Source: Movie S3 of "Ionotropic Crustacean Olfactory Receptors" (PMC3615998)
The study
The authors ask what kind of receptor detects odours in the spiny lobster, Panulirus argus. They look for receptor genes and proteins in the olfactory organ, and use calcium imaging to test how olfactory receptor neurons (ORNs) respond to odorants.

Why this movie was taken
It belongs to a set showing one ORN cluster given an odour mixture or single odorants. Here the odorant is L-aspartate (1 mM), applied repeatedly in 1 s pulses; the paper gives three applications per single odorant, with 60 s between successive sweeps. The cluster is imaged in place in an excised piece of the antennule, with the cuticle opened opposite the sensilla, and is loaded with the calcium indicator fluo-4 (brighter when calcium rises). Single panel; pseudocolour shows background-corrected relative change in fluorescence, not anatomy. No colour key is given; dark blue appears to be little change, lighter blue to green more. The printed clock runs from 0.0 to 187.2 s (157 frames, about 1.2 s apart); a short subtitle marks each stimulus. No scale bar is given.

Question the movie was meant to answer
Does calcium in the cells of this cluster change when L-aspartate is applied, and if so where, when, and how consistently across applications?

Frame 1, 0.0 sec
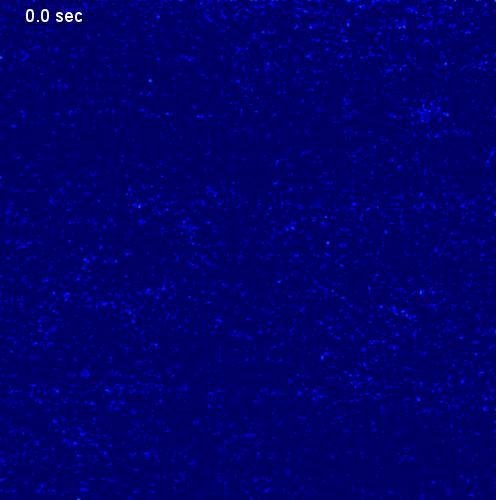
The olfactory receptor neurons (ORNs) of this cluster are at baseline, before any L-aspartate. In the spiny lobster, a cluster holds a few hundred bipolar ORN somata beneath the cuticle of the antennule. Each sends a dendrite into an aesthetasc sensillum, where odorants bind receptors on its fine outer branches, and an axon to the olfactory lobe of the brain. The paper asks which receptors these are; ionotropic receptors, relatives of ionotropic glutamate receptors, are a plausible candidate for an amino acid such as aspartate. If binding depolarizes an ORN, calcium should enter the soma, probably largely through voltage-gated channels, and fluo-4 should brighten. Because each ORN expresses only some receptors, a single odorant should recruit a subset, and the same cells should respond at each pulse if tuning is stable.

No ORN stands out now: the relative change is near zero nearly everywhere, with only faint speckle and no soma-sized signal, and no stimulus is marked. The slightly denser speckle in a few patches is probably noise. Since the map shows change rather than resting calcium, this quiet does not mean that cells are absent or calcium is low. Some lobster ORNs are known to burst spontaneously, so a later rise will need to follow the pulses to count as odour-evoked.

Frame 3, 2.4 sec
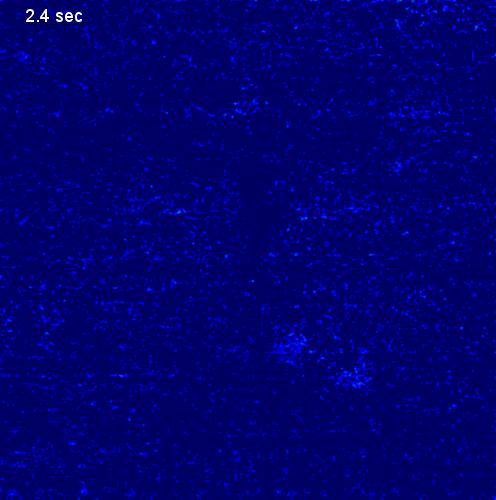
Two neighbouring ORNs have probably let in a little calcium without odour: two compact patches, each plausibly one soma, rise faintly above the speckle by 1.2 s and are still there at 2.4 s, with no stimulus marked. One strengthens between those times while the other stays level or fades slightly, so they do not move in step, which argues against a single shift of tissue or focus. Spontaneous discharge is the likeliest cause, since some lobster ORNs are known to fire rhythmic bursts without odour, each burst carrying calcium into the soma through voltage-gated channels. The signal is weak, though, and noise or slight movement is not excluded.

The rest of the cluster stays at baseline; the denser speckle seen at the start has faded, as expected of noise. If these two cells brighten again between pulses, they are spontaneously active, and only a rise locked to L-aspartate could be credited to the odour.

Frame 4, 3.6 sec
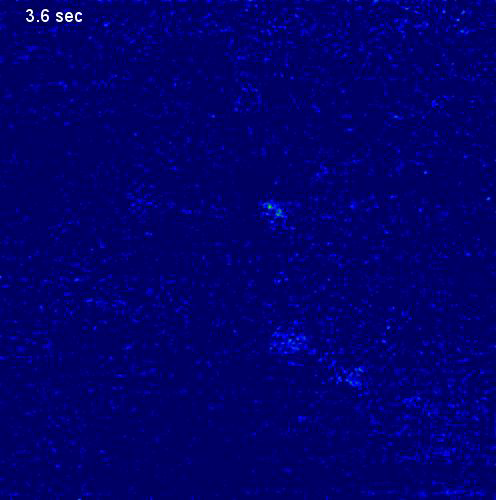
A third ORN, some distance from the first pair, has probably just fired spontaneously. A compact spot that was at baseline at 2.4 s now shows the strongest fluo-4 rise so far, and still no L-aspartate is marked. Calcium climbing from baseline within one 1.2 s interval, in one cell and not its surroundings, fits a burst of action potentials opening voltage-gated channels; a slow drift of dye or focus would be more gradual and shared. The spot is smaller than the earlier two patches, so perhaps only part of the soma lies in focus, and a brief noise spike is possible until the next frames show whether it decays as calcium is cleared.

The first two ORNs hold their signal for a third frame and both are slightly brighter, which makes pure noise less likely. Sustained or repeated firing could keep their calcium up, though slight movement remains possible. Most of the cluster stays silent.

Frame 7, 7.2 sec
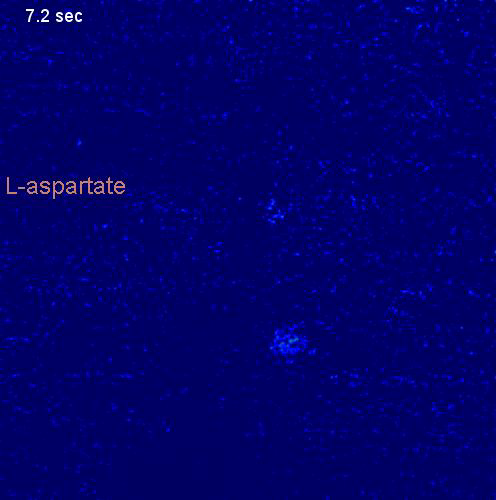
L-aspartate is now marked, from 4.8 s, yet no silent ORN has joined in by 7.2 s. The only clear calcium signals come from cells already active before the odour. The stimulus may still be reaching the dendrites, or few cells here may be tuned to aspartate, so it is early to call this a non-response.

The isolated ORN falls almost to baseline at 4.8 s, brightens again at 6.0 s and is fading at 7.2 s. Its return in the same place weakens the noise explanation and fits repeated short bursts, though slight movement in depth could also make it flicker. Since it rose just as strongly before the pulse, the second rise cannot be credited to odour.

The first pair now separates: one ORN holds its calcium and is slightly brighter, while its neighbour fades at 4.8 s and is lost by 6.0 s. That cell's burst probably ended; odorants are known to inhibit some lobster ORNs, but a single coincidence cannot show that here.

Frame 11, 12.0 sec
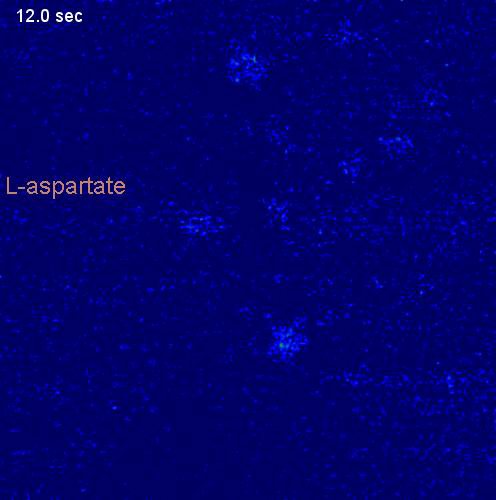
Three silent, well-separated ORNs now take up calcium within one frame of each other, the first change in this movie that looks like a population response to L-aspartate. All three are at baseline at 10.8 s and raised at 12.0 s; the weakest lies among a few faint spots on one side of the cluster, one of which had already risen at 10.8 s. Most ORNs stay silent, as expected if only some carry suitable receptors. The 7.2 s between label and rise is long for receptor current and spiking. In companion movies of this cluster, food extract and L-arginine, labelled from the same 4.8 s, also raise calcium across many cells at about 12.0 s, so the delay probably lies in odour delivery or in the label, not in the neurons. Coincident spontaneous bursts remain possible; repetition in the same cells would decide.

The isolated ORN falls to near baseline at 8.4 s, returns to its earlier peak level at 9.6 s, then decays. With its rises at 3.6 and 6.0 s, this strengthens the case for spontaneous bursting. The remaining ORN of the first pair keeps its calcium elevated throughout, as it did before odour.

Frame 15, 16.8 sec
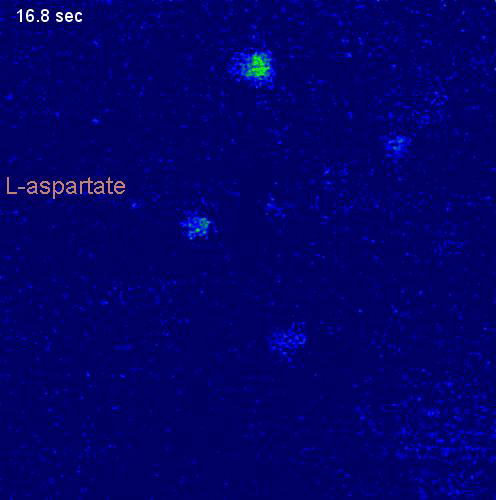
The three ORNs that rose together keep filling with calcium at their own rates, as expected if each sets its own balance of entry and clearance. One climbs at every frame from 12.0 to 15.6 s, becomes the strongest signal so far, and is near plateau at 16.8 s. A second builds more modestly and is nearly level from 15.6 s. The third is weaker but still gains, ending well above its level at 12.0 s. The ORN that has been active since before odour follows another course: it dips at 14.4 s, rebounds fully at 15.6 s and is falling again at 16.8 s. The small bursting ORN, lost at 13.2 and 14.4 s, bursts at 15.6 s. Opposite trends in separate cells argue against a shared shift of tissue or focus.

Fluo-4 follows calcium well within a second, so the multi-second climb probably reflects continued firing, perhaps with odour lingering around the dendrites. The label also lasts much longer than a 1 s pulse, so it does not show when odour is present. The strongest signal leads on one side at 12.0 s and grows on the other by 16.8 s, so two overlapping somata are likely.

The faintest scattered signals at 12.0 s do not persist, so I would not count them as responders. Repetition must still separate odour from spontaneous bursts.

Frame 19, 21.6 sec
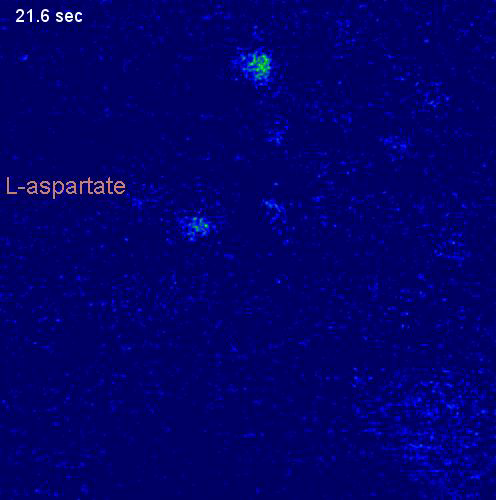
The recruited ORNs hold their calcium long after a 1 s pulse should have ended, while one ORN that was active before odour shuts down. The strongest responder stays near plateau to 20.4 s and dips slightly by 21.6 s, so entry probably still nearly balances pumping and buffering; lingering aspartate or a long spike train could maintain that. The second responder barely changes. The third, weaker one fluctuates and is clearly lower by 21.6 s.

The large ORN that had carried calcium since before the label falls almost to baseline at 18.0 s and is empty from 19.2 to 21.6 s, so its firing has probably stopped. Odour-evoked inhibition is known in a few percent of lobster ORNs (PMC3325939), but a spontaneous pause would look the same, and one event cannot separate them. Clearance this fast suggests that the persistence in the responders reflects continued calcium entry rather than slow dye, although clearance may differ between cells.

The small bursting ORN is silent, then fires again at 21.6 s. A faint soma-sized signal gradually emerges between it and the strongest responder, too weak to assign to odour. A diffuse haze at one edge of the imaged field is far broader than a soma, so slight tissue movement or noise from dim dye is likelier than a response.

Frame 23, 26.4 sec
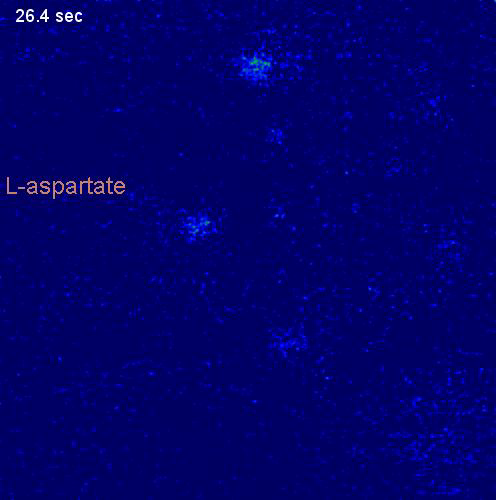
The recruited ORNs are winding down, apart from one late surge beside the strongest of them. At 22.8 s the signal there brightens, but almost all of the gain is on one side, which more than doubles while the other hardly changes; an overlapping neighbour has therefore probably fired a burst. Both sides then fade through 25.2 s and are clearly weaker, though not at baseline, by 26.4 s, as extrusion and buffering outpace entry. The second responder shows no such surge and fades only modestly. The third, weakest responder is essentially cleared by 25.2-26.4 s, so its rise lasted about 13 s.

The large ORN that had emptied begins to refill at 25.2 s and is brighter at 26.4 s. This is a cell resuming firing after a pause of about 6 s, not a new recruit. The small bursting ORN flashes at 21.6 s, is lost at 22.8 and 24.0 s, returns at 25.2 s and is nearly gone at 26.4 s, a repeat more like spontaneous bursting than one odour response. A weak signal near the strongest responder persists, so it is probably a real but weakly active cell.

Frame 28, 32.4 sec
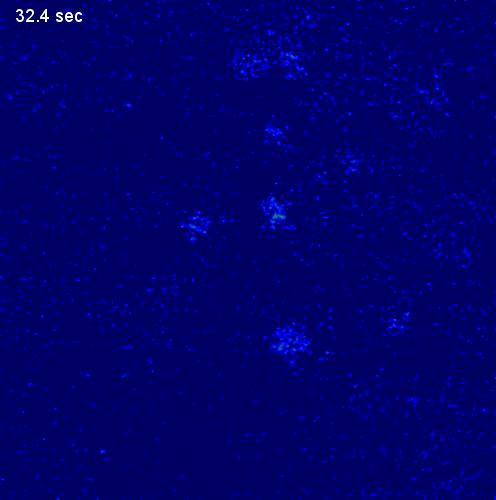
The two main L-aspartate responders are clearing their calcium, while other ORNs follow their own schedules. The strongest stays at a moderate level to 28.8 s, then falls and is only weakly raised by 32.4 s, as expected if its firing has stopped or slowed and extrusion now outpaces entry. The second fades more gently and keeps a remnant. The label is gone by 30.0 s, but both declines began before that, so its removal does not mark when the odour left.

The small bursting ORN brightens at 27.6-28.8 s, fades to baseline by 31.2 s, then rises abruptly at 32.4 s to one of the two strongest signals in the cluster. A rise with no stimulus marked strengthens the case for spontaneous bursting. The large ORN, refilling since 25.2 s, is strongly raised again by 27.6 s and holds its calcium to 32.4 s. It returns to the level it had before the pulse, so resumed spontaneous firing is likelier than a late odour response. A separate soma-sized signal beside the dimming strongest responder appears at 30.0 s, drops at 31.2 s and is clear at 32.4 s, a brief neighbour burst. The diffuse edge haze has largely faded, in no step with any soma.

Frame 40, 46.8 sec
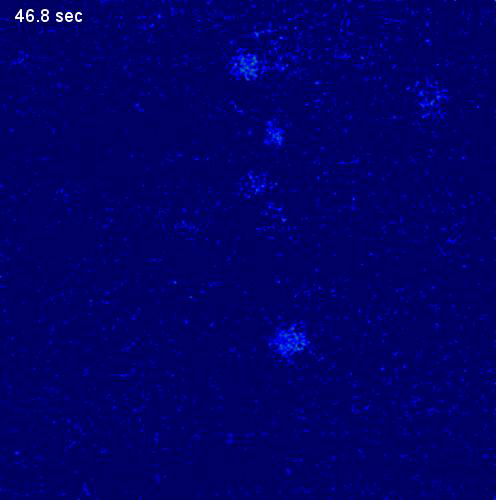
The cluster stays active with no L-aspartate marked, so this interval serves as a look at spontaneous firing. The small bursting ORN peaks at 36.0, 40.8 and 44.4 s and falls between, reaching baseline at 39.6 s, and is fading at 46.8 s. With its burst at 32.4 s, this gives intervals of about 4-5 s, as expected of an intrinsic burster that extrudes its calcium between bursts; the 1.2 s sampling may miss some bursts.

The strongest responder stays low, and so does the second, which is down to a faint remnant by 36.0-39.6 s. A clear rise at 45.6-46.8 s lies on the side of the strongest responder where the late surge of 22.8 s occurred, so it probably belongs to the overlapping neighbour. A previously silent ORN appears in the row at the same time, and other weak cells strengthen. Near-simultaneous spontaneous rises therefore occur here, although two of the three cells recruited at 12.0 s take no part, and the third can be separated from its neighbour only by position. The large ORN holds its calcium up throughout, so its firing has been sustained since it refilled.

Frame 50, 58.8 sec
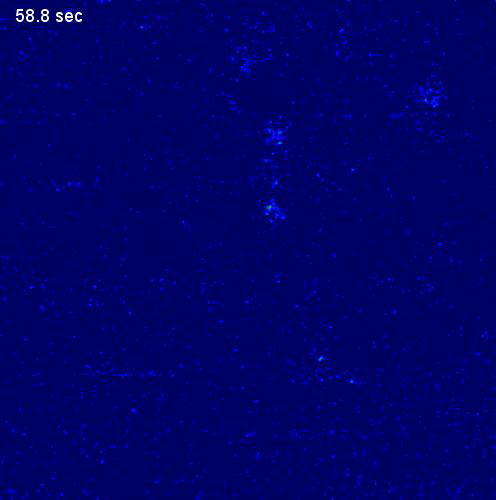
Spontaneous firing now includes a complete pause: the large ORN, full of calcium since 27.6 s, drops at 52.8 s, is weak by 55.2 s and empty by 58.8 s, with no L-aspartate marked. Its earlier shutdown at 18.0 s came under the label, so this repeat shows that the cell can stop without odour and weakens inhibition by aspartate as the explanation. It empties over about 6 s, as expected if extrusion takes over once firing stops. A smaller ORN beside it rises at 49.2 s and fades by 55.2 s, out of step with it.

The neighbour overlapping the strongest responder dips at 50.4 s, surges to the strongest signal of the interval at 52.8 s, then declines, as expected of a fresh burst. Within a row of ORNs, the recently recruited cell peaks at 55.2 s and is nearly lost by 58.8 s, when the bursting ORN next to it brightens. Both were visible at 55.2 s, so this is not one cell shifting. An ORN far to the side gains calcium slowly and stays raised.

These staggered courses weaken slight movement as the explanation for the rises at 46.8 s, and any second response must stand out from them.

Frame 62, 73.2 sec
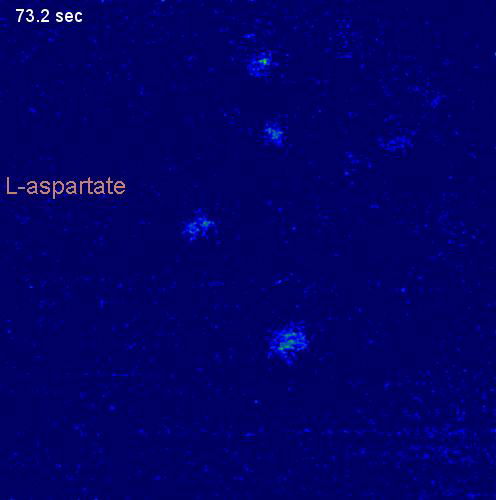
The same three ORNs recruited at the first pulse take up calcium again, the repeat expected if aspartate excites a fixed subset. All three sites begin to rise at 72.0 s and are clear by 73.2 s, the third again the weakest. Their onset comes exactly 60 s after the 12.0 s rise, matching the 60 s between applications. The second label, from 70.8 s, precedes the rise by only 1.2 s, against 7.2 s at the first, because it starts 66 s after the first label. In the companion L-arginine movie, calcium also rises at 12.0 and 72.0 s under identically timed labels, so the label is probably late, not the neurons fast.

The largest signal is not odour-evoked in onset: the large ORN refills from 61.2 s, after its pause, and is strong by 66.0 s, before any label. A lobe beside it at 64.8-66.0 s fades while it persists, so it is probably a separate neighbouring cell. In the row of ORNs, one stays elevated throughout, while the bursting cell peaks at 69.6 s and is lost by 73.2 s, when its burst has probably ended; inhibition by aspartate is possible but unproven.

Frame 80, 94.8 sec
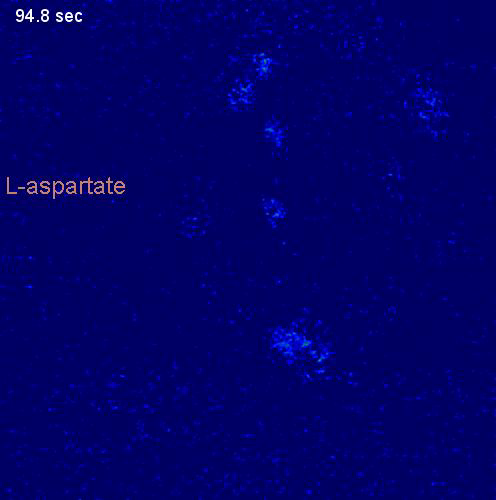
The three repeat responders complete a second L-aspartate response much like the first. The strongest climbs to about 78.0 s; the second stays near its maximum from 74.4 to 80.4 s; the third, weakest one peaks near 78.0 s. All then decline: the third is gone by 84.0 s, the second falls steadily and is almost gone by 94.8 s, and the strongest is weak by 87.6 s, with a remnant that brightens again at 90.0 s. The third again clears first and the second over about 20 s, so each cell seems to keep its own time course. A shared drive from aspartate receptors, waning as odour washes out, would explain this; two repeats make chance overlap of spontaneous bursts unlikely.

Other ORNs do not follow that course, which argues against whole-tissue movement. The bursting ORN keeps firing every 2-4 s through the response. The large ORN holds its calcium with only a mild decline by 94.8 s, while a lobe beside it reappears by 80.4 s and lasts, supporting a separate neighbour. At 93.6-94.8 s a previously silent ORN touching the strongest responder begins to fill. Starting more than 20 s after the shared rise, it fits spontaneous firing better than a 1 s pulse.

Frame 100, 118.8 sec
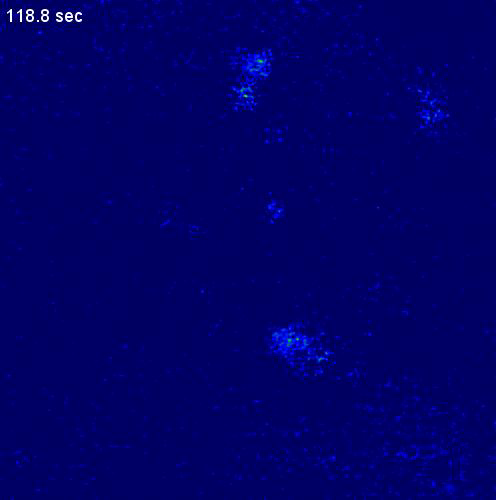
The ORNs keep firing spontaneously after the second pulse, with no L-aspartate marked from 96.0 s. The large ORN pauses for the third time: its calcium is halved at 97.2 s, low at 98.4 s and absent from about 100.8 to 105.6 s, then refills by 110.4 s and stays high to 118.8 s. Its shutdowns near 18, 54 and 98 s are 36 and 44 s apart, a slow rhythm of its own rather than a response to pulses 60 s apart. The lobe beside it outlasts its dip, further support for a separate neighbour.

The small bursting ORN is silent at 98.4 s, then peaks at 99.6, 104.4, 106.8-108.0 and 111.6 s, almost clearing between most of these, and shows a weaker rise at 118.8 s, as expected of repeated bursts followed by quick extrusion. A small ORN beside the large one has one brief burst at 99.6 s.

The two second-pulse responders away from the touching pair stay near baseline throughout. In the touching pair, the strongest responder remains moderately raised, and its newly active partner gains calcium irregularly to 118.8 s. Both therefore enter the next pulse from a raised level, which will make their responses harder to judge than those of the silent cells.

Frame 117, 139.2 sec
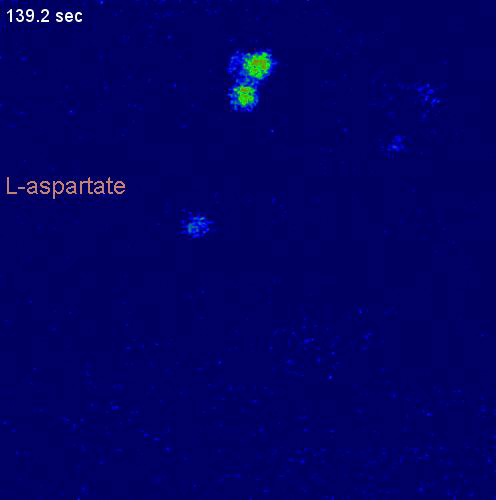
A third L-aspartate pulse recruits the same three ORNs once more. The two that had been near baseline, away from the touching pair, rise at 130.8-132.0 s; one strengthens to 135.6 s and holds, the other stays weak, the same ranking as before. The strongest responder, in the touching pair, was already raised: it dims at 129.6 s, surges at 132.0 s and climbs to 139.2 s. The shared rise comes 60 s after the second, although the label, on from 124.8 s, leads it by 7.2 s. Three matching rises make stable tuning to aspartate likely. In the companion acetylcholine movie of this cluster none of these sites rises on this schedule, so mechanical disturbance by the flow is an unlikely cause.

The other cell of the touching pair stays moderate until 134.4 s, then surges from 135.6 s. It was silent through the first shared rises and had been filling since 94 s, so it cannot be called a repeat responder.

The large ORN empties from about 134 to 139.2 s, so movement of the whole tissue is unlikely. This fourth shutdown comes about 37 s after the third, as its own rhythm predicts, so a spontaneous pause is likelier than inhibition. The small bursting ORN comes and goes throughout.

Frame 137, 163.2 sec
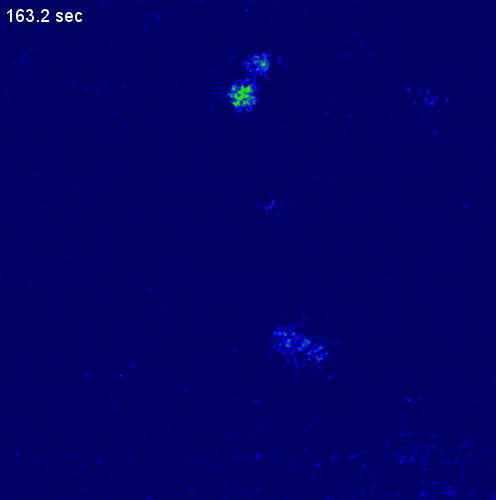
The third response winds down in the three repeat responders in the same order as before: the weakest is gone by about 145 s, the second fades steadily and is lost by 159.6 s, and the strongest falls to a moderate level by 151.2 s but does not clear. That decline fits odour washout, with spontaneous firing probably holding up the strongest, as it did before the pulse. Its touching partner dims to 146-151 s, then regains strong calcium from 152.4 s and keeps it to 163.2 s with no stimulus marked, probably by renewed spontaneous firing.

Other ORNs move oppositely. The large ORN refills by 147.6 s, with the label still on, and stays raised with its adjoining lobe. Its four pauses recur about 36-44 s apart, with and without the label, which strongly favours an intrinsic rhythm over inhibition by aspartate. The small bursting ORN fires at 142.8-144.0, 147.6-148.8 and 153.6 s. A separate ORN touching it rises from 150.0 s, peaks at 153.6 s as the brightest signal of that moment and is cleared by 157-158 s. So late a start, in a cell without a shared rise at earlier pulses, fits a spontaneous burst.

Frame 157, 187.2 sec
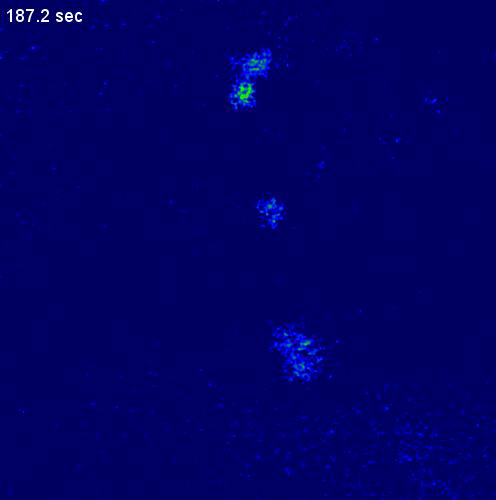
The cluster ends the movie still spontaneously active: no L-aspartate is marked, yet several ORNs hold or regain calcium. In the touching pair, the ORN that refilled by 163.2 s stays strong to 187.2 s, probably through continued firing that balances extrusion. Since it can do this unprompted, its surge after the third pulse is weak evidence for odour. Its neighbour, the strongest aspartate responder, is moderate at 166.8 s, dips to its lowest at 172.8-174.0 s, recovers by 175.2 s and is broader at 187.2 s, when the overlapping cell beside it also brightens. The small bursting ORN peaks at 168.0, 174.0, 177.6, 181.2 and 187.2 s. The large ORN and its adjoining lobe stay raised, and another neighbour lights up at 184.8 s. The two other aspartate responders remain at baseline throughout, as they should if odour drives them.

Over the whole movie, three ORNs rose at 12.0, 72.0 and 132.0 s, in the same places and with the same order of strength in the second and third of them. The two quiet ones give the cleanest evidence of a tuned subset; the strongest also fires between pulses. The rest of the visible activity is spontaneous or cannot be tied to the pulses.

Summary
Lobster ORNs detect odorants on dendrites inside aesthetasc sensilla. In excitatory responses, receptor current drives spikes, and calcium enters the soma, where fluo-4 reports it; extrusion and buffering then restore baseline. Here spikes and receptors are inferred, not seen.

The map is near zero at 0.0 s, perhaps partly because early frames set the reference. A few ORNs gained calcium by 1.2-3.6 s, before any label. Three separate ORNs then rose together at 12.0 s, again at 72.0 s, and again at 130.8-132.0 s. The weakest cleared within about 12-14 s each time and the second within about 20-25 s; the strongest was slower and kept a raised level late in the movie. Around them, a small ORN burst every few seconds, a large ORN emptied and refilled four times, and a cell touching the strongest responder became active from about 94 s and stayed so to 187.2 s.

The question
Yes, in three ORNs of the visible cluster. Their rises recur at the same places 60 s apart, the interval given between applications, and no other times spaced 60 s apart show a comparable shared rise. Two of the three are near baseline between pulses, apart from slow decay; the strongest lies against spontaneously active neighbours and was already raised before the third pulse, so its evidence is weaker. In the companion acetylcholine movie of this cluster these sites do not rise on the schedule, although another cell does, so a purely mechanical effect of the flow is unlikely.

The labels run 4.8-28.8, 70.8-94.8 and 124.8-148.8 s, far longer than a 1 s pulse and not evenly spaced. Calcium in the L-arginine movie also rises at 12.0, 72.0 and 132.0 s under the same labels, so the second label is probably about 6 s late, and the labels give no true latency. Most of the field does not respond, and dim or unfocused cells could be missed. The movie does not identify the receptor.

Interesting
1. The small ORN bursts throughout, typically 3-7 s apart, with and without the label. It is probably an intrinsic burster (fairly confident). In other lobster work, such cells respond according to burst phase, and a population of them can encode the time between odour encounters (PMC7224200). Pulses at different burst phases, with paired electrophysiology, would test this.

2. The large ORN loses its calcium near 18, 54, 98 and 136 s, and refills about 8-11 s later. Gaps of 36-44 s, twice starting without a label, point to a slow intrinsic rhythm (fairly confident) rather than inhibition by aspartate. A long odour-free recording would show whether it persists.

3. The sites of the two quiet aspartate responders also respond, more strongly, to L-arginine in the companion movie. The cells may therefore be broadly tuned to amino acids (moderate confidence). Single lobster olfactory neurons express 9-53 tuning ionotropic receptors, with one to a few abundant (PMC7510291), which could allow this. Dose-response curves and mixtures in the same cells would separate shared from distinct receptors.

